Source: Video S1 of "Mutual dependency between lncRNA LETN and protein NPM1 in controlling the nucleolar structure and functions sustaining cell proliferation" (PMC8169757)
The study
The authors examine a little-studied human long non-coding RNA, which they call LETN, and NPM1, an abundant protein of the nucleolus, in cultured human cancer cells. They test where the RNA is found, which proteins it associates with, and what it does in the cell.

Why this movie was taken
It follows the RNA and the protein together in living HUH7 human liver cancer cells. The cells were co-transfected with three plasmids: NPM1 tagged with mCherry (red), LETN carrying MS2 tags, and an MS2-GFP fusion protein that marks the tagged RNA (green). Both NPM1 and LETN seen here are therefore exogenously expressed. Imaging on a confocal microscope began 24 h after transfection, one picture every 15 min, for 12.5 h. Four panels: transmitted light (top left), red channel (top right), green channel (bottom left), and all three merged (bottom right), where overlapping red and green look yellow. The clock (h:min:s) is at bottom left. Scale bar 5 µm.

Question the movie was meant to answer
Where are the tagged RNA and NPM1 in a living cell over time, and how do their distributions compare?

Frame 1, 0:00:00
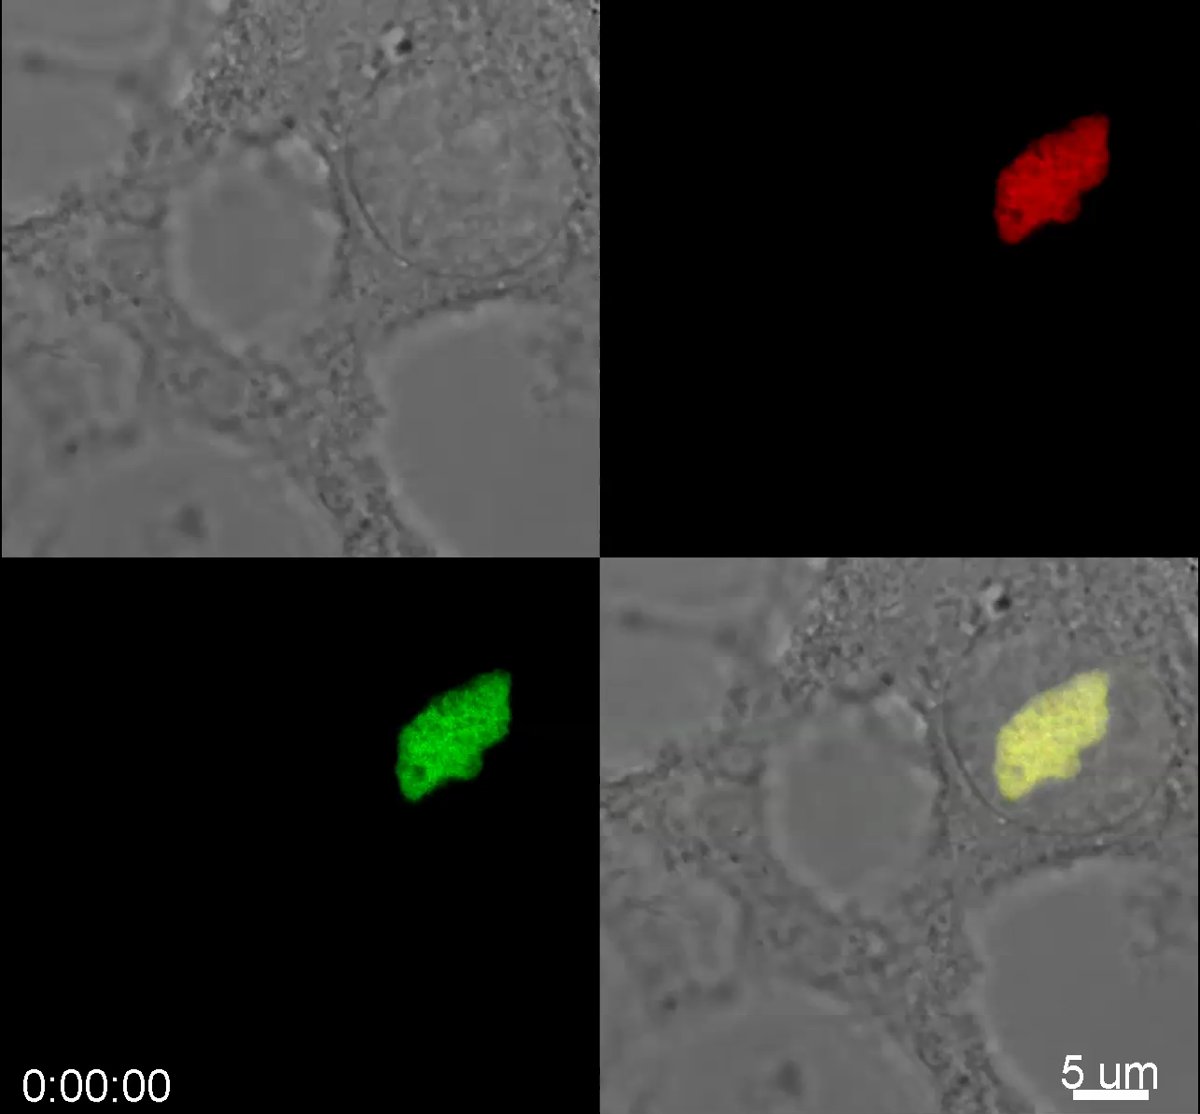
The system is the nucleolus of a living HUH7 cell, the nuclear compartment where ribosomal RNA is made, processed and packed into ribosomal subunits. It has no membrane: proteins and RNAs stay together through many weak contacts while exchanging with the nucleoplasm. From other work, NPM1 forms pentamers that bind RNA and arginine-rich proteins, and it builds the outer granular component around the fibrillar centres where rDNA is transcribed. The experiment asks whether LETN, reported by MS2-GFP, shares NPM1-mCherry's location and keeps sharing it over hours.

The cell is in interphase, with a smooth, intact nuclear outline about 15 µm across. Inside lies one large, lobed nucleolus, roughly 10 µm long, and NPM1 and LETN fill it with the same outline. Both thin out in the same small pocket near one end, perhaps a fibrillar region or a nucleolar cavity that excludes them. Neither shows clearly in the nucleoplasm or cytoplasm, although a dilute pool could fall below the display threshold. Neighbouring cells show no signal, so they probably did not take up or express the plasmids.

This match places the two in one compartment but does not prove binding. Both are overexpressed, and MS2-GFP reports LETN only insofar as it is RNA-bound.

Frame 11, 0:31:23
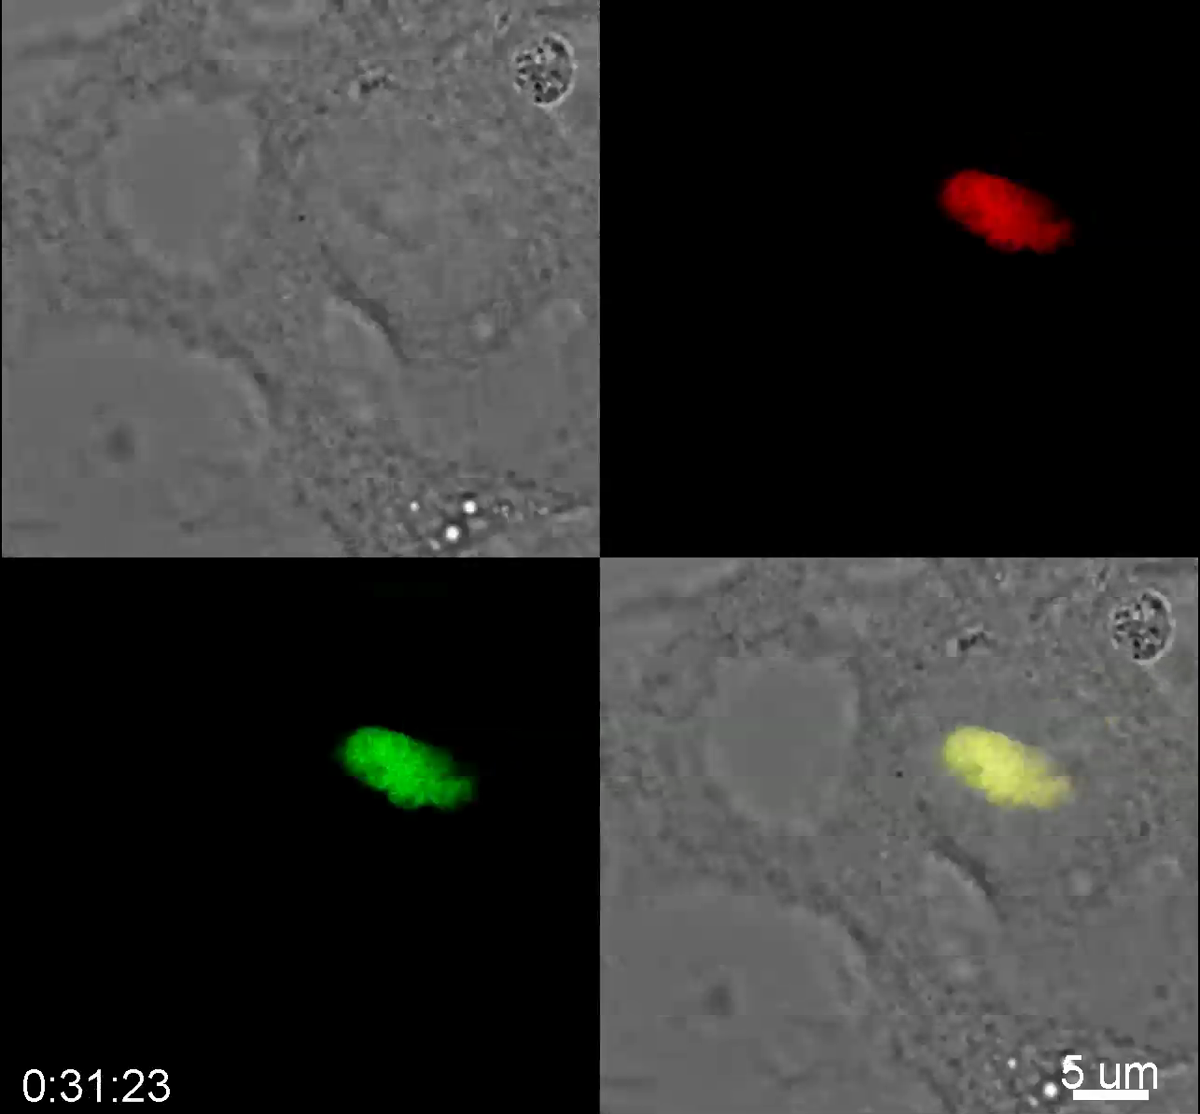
The nucleolus turns as a single body, carrying NPM1 and LETN with it: its long axis swings clockwise by roughly 70° over two steps, one per new 15-min image. The side lobe keeps its place on the outline as it swings, so the structure seems to rotate rather than dissolve and rebuild. Neighbouring cells shift across the field without a matching turn, so stage drift explains only the displacement.

The whole nucleus is probably rotating. In other cultured cells, dynein and microtubules pulling on the nuclear envelope can do this, and chromatin holds the nucleolus so that it turns too. The round nuclear outline offers no landmark to rule out movement of the nucleolus within the nucleus.

NPM1 and LETN keep matching outlines and fade together at one end, probably where the nucleolus tilts out of focus. The small pocket is no longer distinct, but this focal change means its loss need not be real remodelling.

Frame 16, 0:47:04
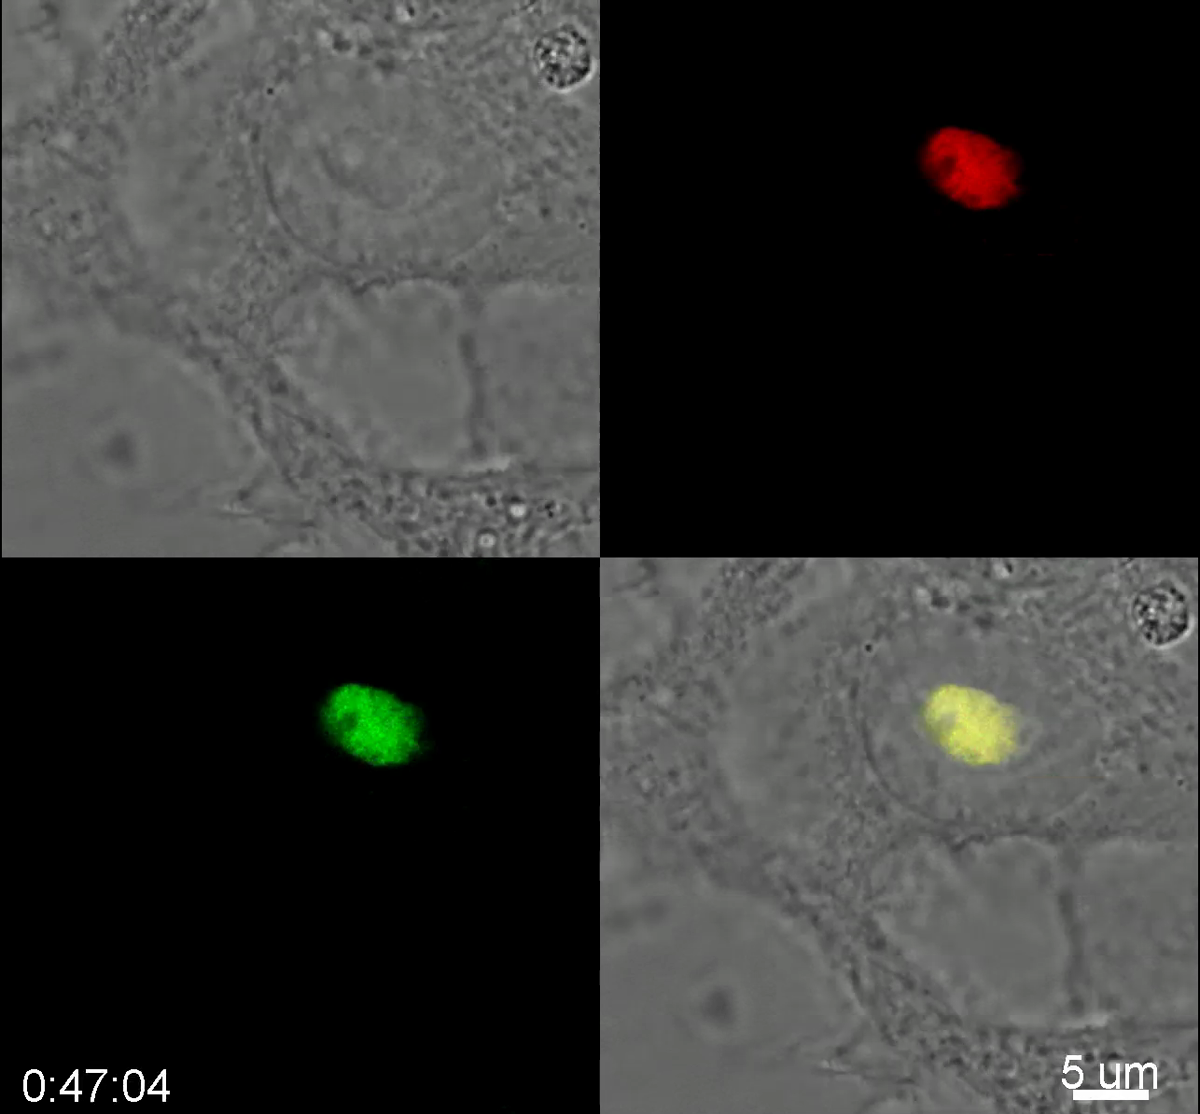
The nucleolus now presents a shorter, rounder section, about 7 by 5 µm instead of 10 by 4 µm, with NPM1 and LETN changing shape together in a single 15-min image step. The likeliest cause is that it tilted or is being cut at another level: the nuclear rim has sharpened and the neighbours' lipid droplets have changed from bright dots to rings, so the focal plane has moved relative to the cells. True rounding is possible, since nucleoli in other cells relax like viscous droplets, but one optical section cannot show it.

A pocket poor in both NPM1 and LETN is visible again near one end. If it is the original one, its earlier loss was focal, and LETN shares NPM1's internal exclusion as well as its outline.

The nucleus has also moved about 3 µm while the dark body in a nearby cell stayed put, so the cell itself probably shifted. Its rim remains intact, with no sign of mitosis.

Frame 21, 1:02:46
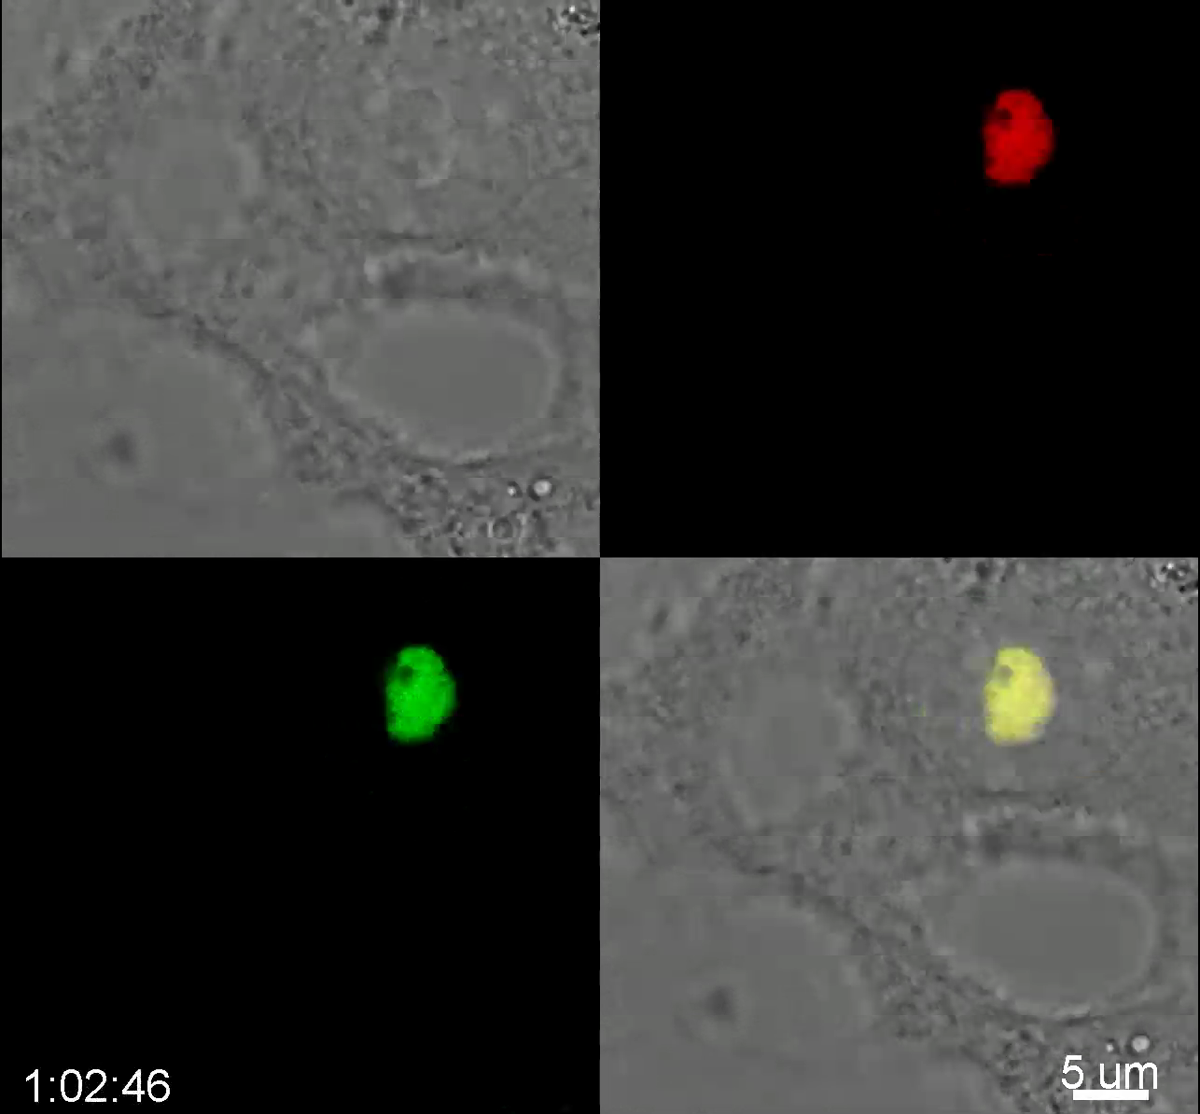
The nucleolus has turned again as one body, carrying NPM1 and LETN together. Its long axis swings clockwise by about 50–60° in a single 15-min image step, and the pocket that excludes both molecules swings by a similar angle, staying near the same end. The pocket therefore serves as an internal landmark: the nucleolus keeps its internal organisation while it turns, probably with the nucleus. NPM1 and LETN still share both outline and pocket, as expected if LETN occupies the NPM1-rich granular component.

The section remains compact, about 6.5 by 5 µm, despite another focal change that blurs the nuclear rim. Real rounding is thus a little more plausible, though still unproven. NPM1 stays concentrated, which argues against entry into mitosis, when it disperses in other cells.

The nucleolus moved nearly 4 µm, but neighbouring granules shifted the same way; the unmoving dark body may be a fixed optical mark, so my earlier inference of cell movement was too strong.

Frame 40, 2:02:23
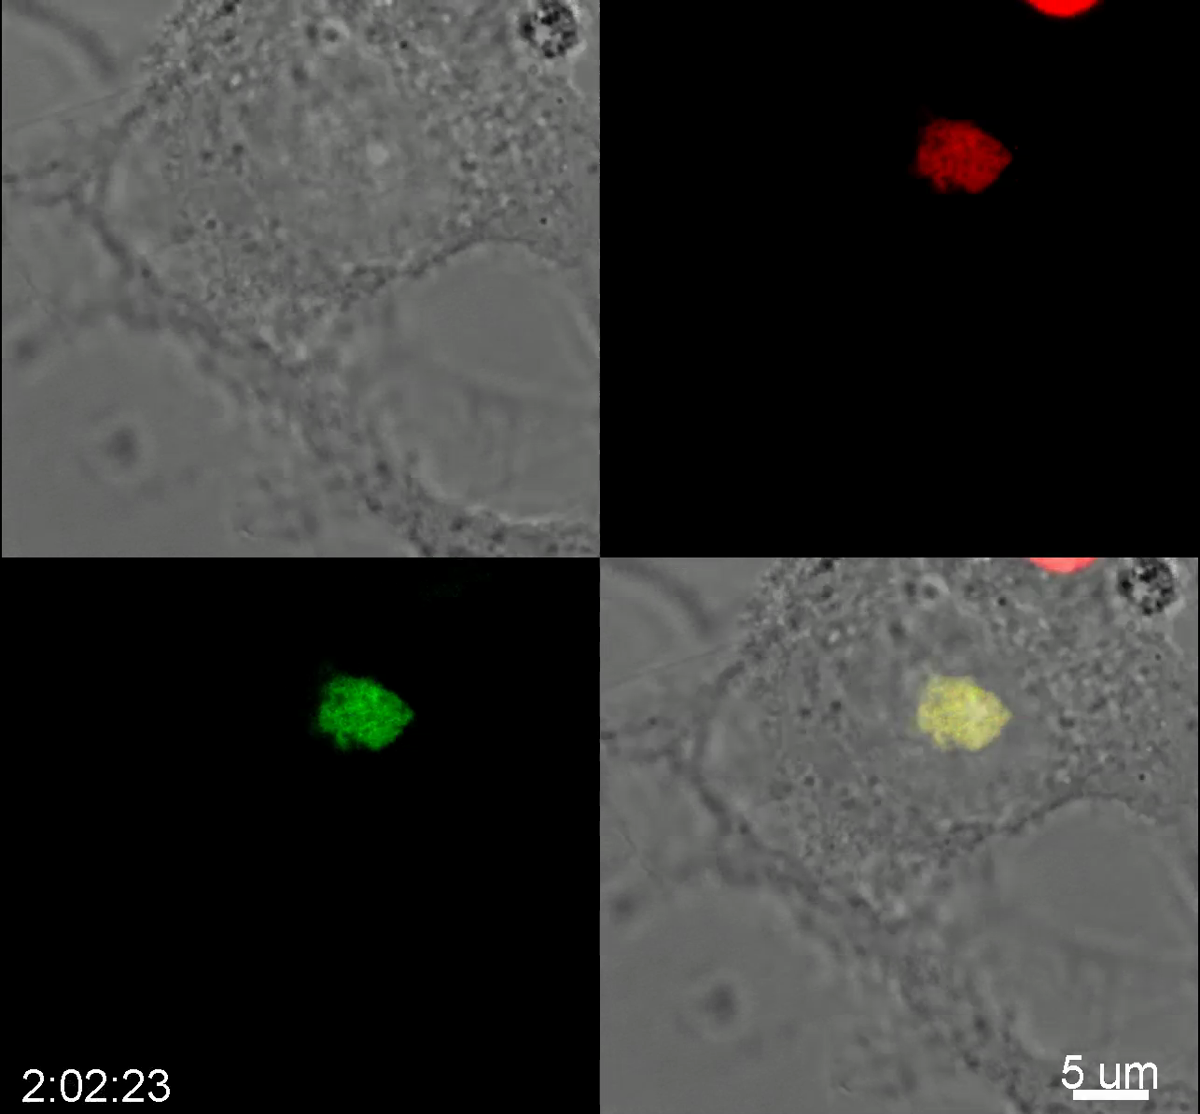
The nucleolus keeps NPM1 and LETN together as it turns again. The shared pocket swings clockwise by roughly 80–90° by about 1:21, and both molecules then outline the same side lobe at about 1:34. The nucleolus also lengthened to nearly 8 µm before returning to a 6.5 by 5 µm section. This reversibility weakens my suggestion of real rounding and favours tilt or a changing optical section.

Both signals dim abruptly in the new image at about 1:47 and become mottled, and the pocket is no longer distinct. The cut is probably nearer the nucleolar surface, since transmitted-light focus changes too. Partial loss of NPM1 and LETN cannot be excluded, but neither visibly spreads into the nucleoplasm, and a nuclear outline is still discernible then.

A very bright NPM1-mCherry-channel object enters at the field edge without matching LETN signal. It may be an NPM1-only nucleolus or fluorescent debris; either way, its missing partner argues against mCherry bleed-through creating the overlap.

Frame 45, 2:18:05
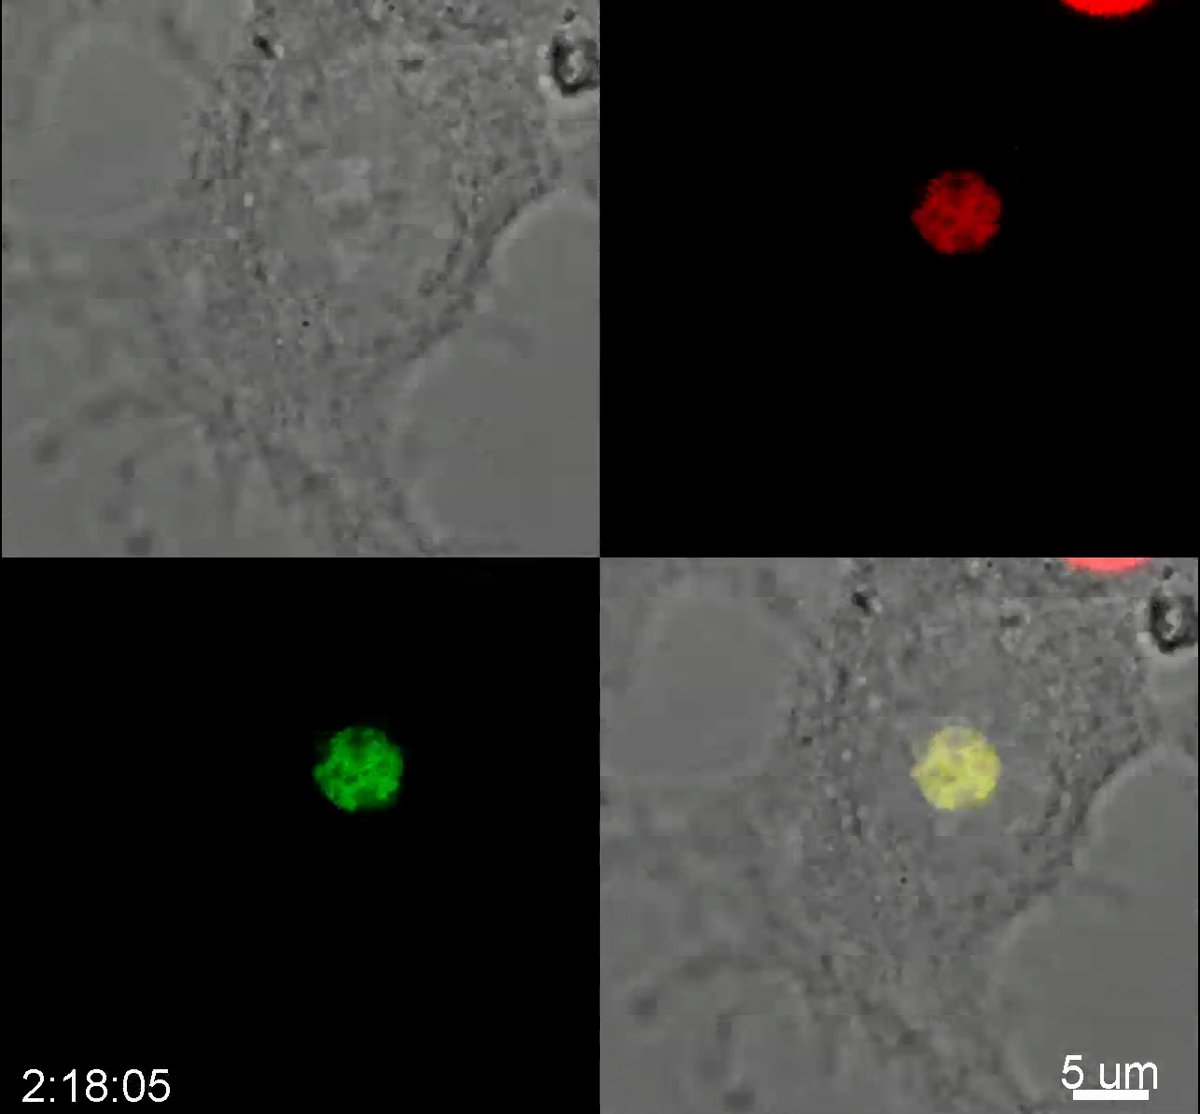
The nucleolus presents a nearly circular section, about 5.5–6 µm across, in place of the pointed one about 6.5 by 5 µm, and NPM1 and LETN make the change together in one new image. Surface tension could round it, but the cytoplasmic granules and cell borders have changed focus as well, so a different cut through a tilting nucleolus explains this at least as well.

Both molecules now leave several small gaps inside the section, broadly in the same places. These gaps are probably fibrillar centres with their dense fibrillar shells, which in other cells sit as many small units within the NPM1-rich granular component. That would place LETN in the granular component, although the dim signal makes fine detail uncertain.

The cell's outline has shifted with its neighbours', and the nucleolus and the bright NPM1-only object moved in different directions, so cell movement or deformation probably adds to stage drift. Neither molecule visibly spreads into the nucleoplasm.

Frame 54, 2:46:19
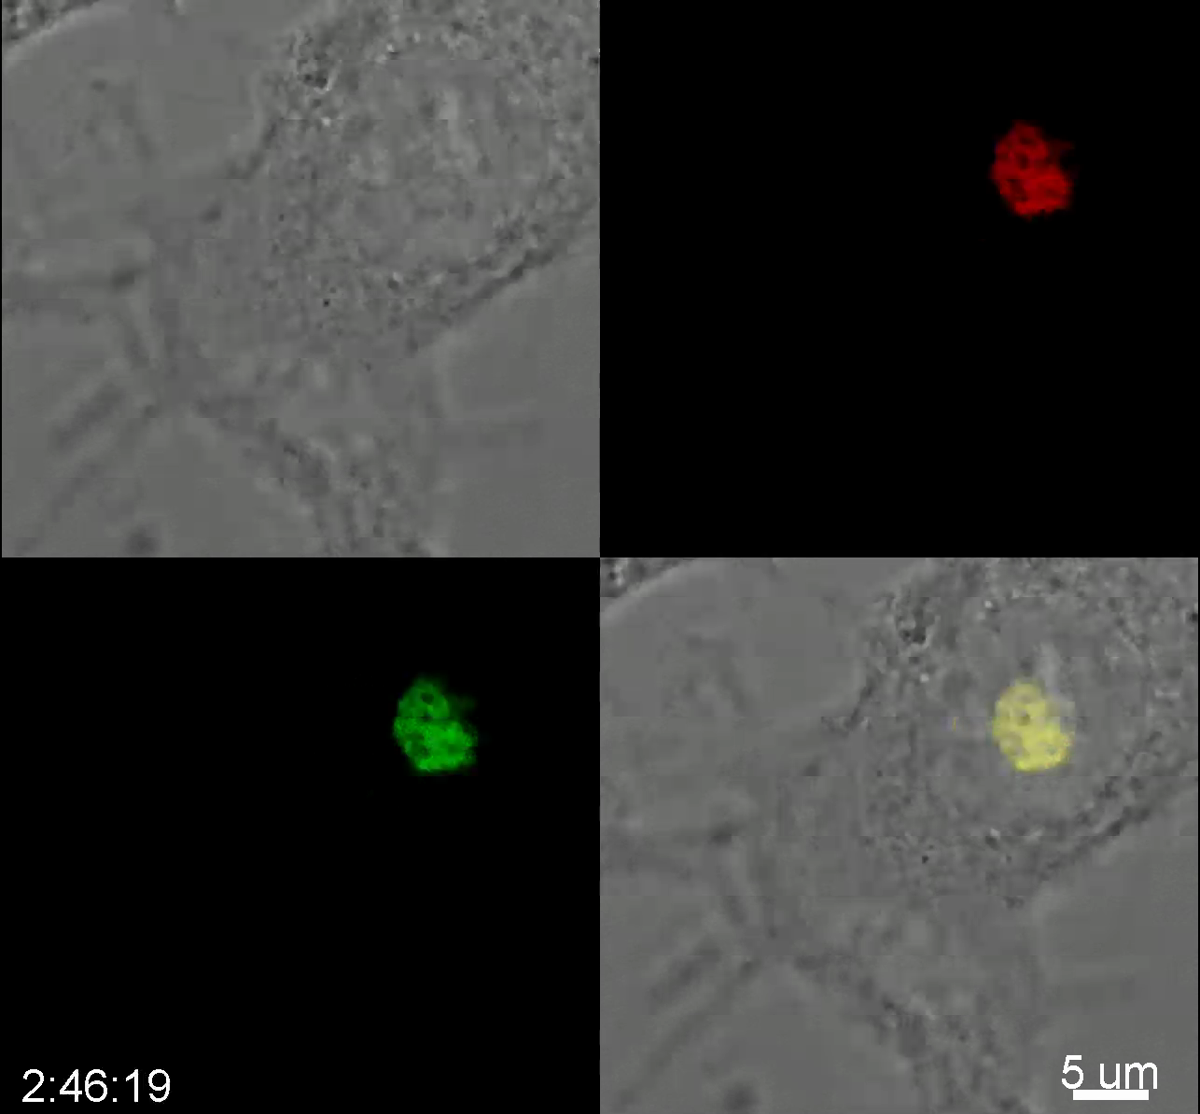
The nucleolus now shows its internal architecture most clearly: NPM1 and LETN form a continuous mesh around several rounded gaps, each under about 1 µm, and both molecules avoid broadly the same gaps. Their appearance in two successive new images, despite a change of transmitted-light focus, makes them likely to be real compartments rather than patchy dim signal. This strengthens the case for LETN in the NPM1-rich granular component, with fibrillar centres and their dense shells probably filling the gaps. Without a marker for those regions, nucleolar cavities or intruding chromatin remain possible.

The section becomes angular, then about 6 by 5 µm with a notch and a faint side lobe, so the nearly circular shape did not last. Tilt or a different cut explains this better than lasting surface-tension rounding.

The nucleolus and surrounding cell body moved about 5–6 µm while the trailing cell process shifted much less, which suggests migration or stretching on top of stage drift.

